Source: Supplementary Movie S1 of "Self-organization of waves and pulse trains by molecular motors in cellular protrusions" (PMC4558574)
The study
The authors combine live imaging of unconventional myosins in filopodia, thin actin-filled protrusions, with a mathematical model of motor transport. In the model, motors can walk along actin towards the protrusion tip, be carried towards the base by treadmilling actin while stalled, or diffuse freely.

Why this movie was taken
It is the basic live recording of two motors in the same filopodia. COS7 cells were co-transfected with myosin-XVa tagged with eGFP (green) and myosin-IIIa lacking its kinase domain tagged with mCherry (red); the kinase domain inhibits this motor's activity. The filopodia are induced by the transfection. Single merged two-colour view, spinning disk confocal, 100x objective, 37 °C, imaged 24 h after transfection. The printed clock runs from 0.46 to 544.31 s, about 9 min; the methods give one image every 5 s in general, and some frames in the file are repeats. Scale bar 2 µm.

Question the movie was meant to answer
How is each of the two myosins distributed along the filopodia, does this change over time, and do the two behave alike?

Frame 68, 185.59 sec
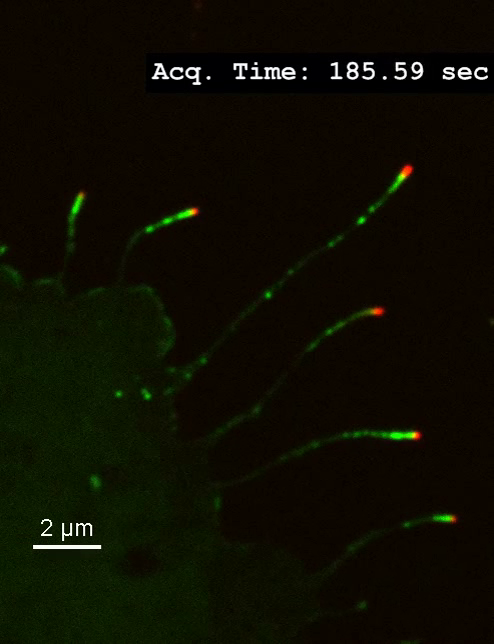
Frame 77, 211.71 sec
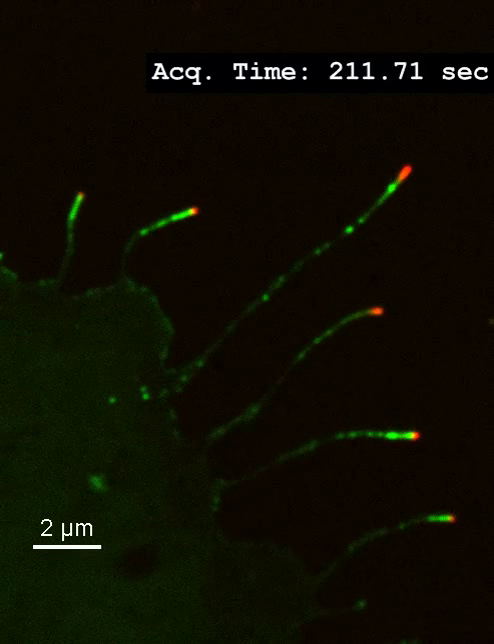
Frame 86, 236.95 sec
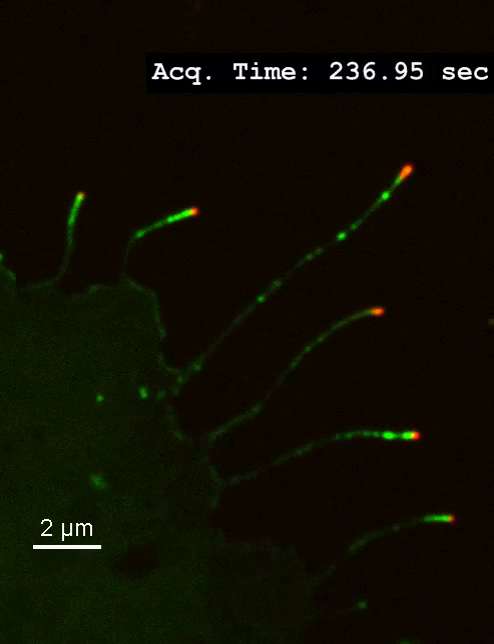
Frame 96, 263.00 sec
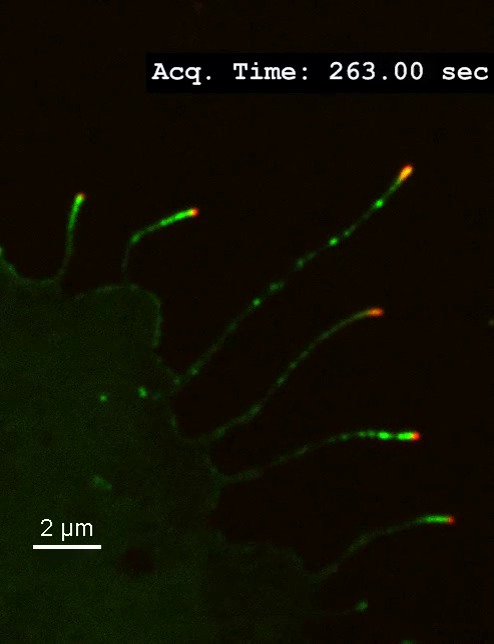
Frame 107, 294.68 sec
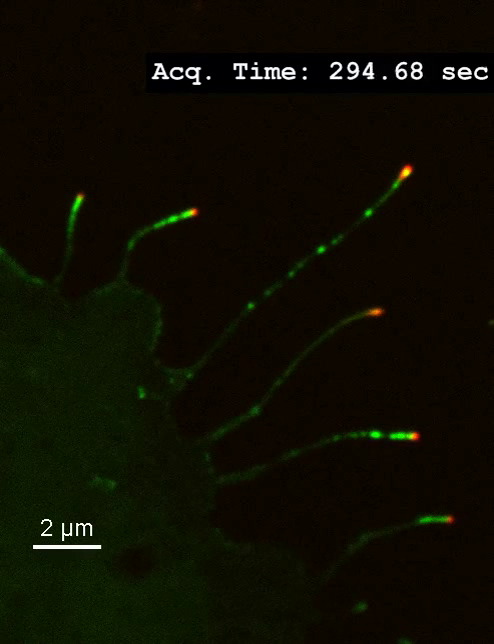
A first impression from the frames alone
The tip alternates between myosin-XVa-poor and myosin-XVa-rich states, like a load-and-release cycle. Seen: the cap is mostly myosin-IIIa at about 201-217 s, just as a compact myosin-XVa batch leaves. It regains myosin-XVa by 263 s and stays rich until about 423 s. It becomes poor again once new batches separate at about 433-494 s. An earlier poor-to-rich swing is suggested between about 65 and 160 s. Both motors are barbed-end directed, yet only one cycles visibly. Inference: walking may load myosin-XVa until crowding or stalling hands a block to rearward flow. Two clear cycles are too few to claim a period, and small beads also leave between the large batches.

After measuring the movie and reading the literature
Filopodium tip fills with motor, then empties
At the tip of a thin cell protrusion one motor protein (myosin-XVa) builds up and then drops as batches slide back toward the cell, while a second motor (myosin-IIIa) stays near the tip; the source paper already describes and plots this, apparently for this same protrusion.

What cannot be settled here comes first. The cause of release is untested: actin is not labelled, red is saturated, there is one cell and no other movie. A timing test also came out mostly negative: the zone behind the cap lags the cap by 40-80 s in all six filopodia, but surrogates leave only 2 of 6 significant, and not the longest one.

The observation itself is real. In the longest filopodium, myosin-XVa in the outer 0.3 µm of the cap went 697 (60 s), 877 (135 s), 390 (200 s), 1174 (400 s), 443 (485 s), against frame noise of about 36. The first reader's times are right. In the two large falls, green over the last 1.2 µm changed by -1% and +10% and cap red by -7% and -2%, while the zone behind the cap gained up to 27% and 53%. That is redistribution, not bleaching or focus, and a batch can be seen separating. The red cap does lengthen near 220 s.

Across six filopodia I examined 12 cap falls over 20%. Eight, in 5 of 6 filopodia, show this handover pattern; four do not, and one of those also loses 32% of red. The limits were set after seeing the data.

The load-and-release reading is partly supported. Loading followed by rearward handover is seen. A fixed threshold is not: the two large releases began at 877 and 1174, and the cap stayed rich for about 150 s without a large release. Two large falls give no period. Stalling and crowding are inference.

Flow-gated loading is a weak rival. Bead speed is anticorrelated with cap load in 3 of 6 filopodia (-0.54, -0.71, -0.52) and not in the other three (-0.11, +0.12, -0.04). After detrending only F4 remains significant, and F4 has few beads. The longest tip refills while flow is still fast.

The source paper already reports the finding. Its text says tip myosin-XV varies in time, is depleted after each aggregate and, in the model, rebuilds to a threshold. Fig. 9d appears to plot this same filopodium: my montage gives the same sequence of red cap, orange cap and final bead pair, a match by eye. Fig. S1b shows only shaft decay. Other myosin papers were read by passages and concern tip accumulation, not this cycle.

Verdict: correctly seen, already described, plotted and modelled by the authors. What remains new is a set of intensity numbers and a mixed flow comparison.

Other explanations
(1) Flow-gated loading (rearward speed sets when the cap fills or empties): about 20%. For: bead speed in the tip frame is anticorrelated with cap load in 3 of 6 filopodia (F1 r -0.54, F3 -0.71, F4 -0.52). Against: the other 3 of 6 show none (Fs -0.11; Fss +0.12, F2 -0.04, a check, on fewer good time points); F1 has p about 0.1; F3 falls to -0.29 (p 0.13) after detrending; only F4 stays significant, and its few beads give some negative speeds; F1 refills at 240-300 s while flow is 11-13 nm/s. (2) Random batch arrival without a cycle: about 25%; F1 has two large falls and the surrogate test in F1 is negative. The authors suggest a time-dependent, possibly stochastic tip condition. (3) Focus or bleaching: about 3% for the F1 swings; total green and cap red stay nearly flat, though red is saturated. It may explain part of Fss 55-200 s (red -32%). (4) Overlap or red-cap elongation: about 5%; the green profile itself flattens and a peak separates.

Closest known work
Nearest: PMC4558574 (source, opened): same observation, with the same accumulate-deplete-refill explanation and a model. Left as new: only the cap-intensity numbers and the weak, mixed comparison with flow. PMC11527427 (opened by passages): myosin-10 excess and traffic jams at U2OS filopodial tips; no load-and-release cycle in the passages read. PMC10801316 (opened by passages): tip-localised myosins and protrusion extension; no tip pulses in the passages read. PMC5077179 (opened by passages): myosin-10 trapped at filopodial tips, with stalled and diffusive periods; no tip pulses in the passages read.

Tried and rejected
My first version counted 11 detected falls; the detector printed 10, and two late ones were then added by hand. It also cited the 40-80 s lag in all six as support; a surrogate test leaves 2 of 6. It gave the flow result as three of four; with Fss and F2 tested it is 3 of 6. A first flow estimate was clipped at 11.8 nm/s and redone with a wider range and a synthetic control returning 15.0 for 15 nm/s. Bead tracking lost the fast F1 beads at 180-300 s and was not used for correlation. No period was estimated.

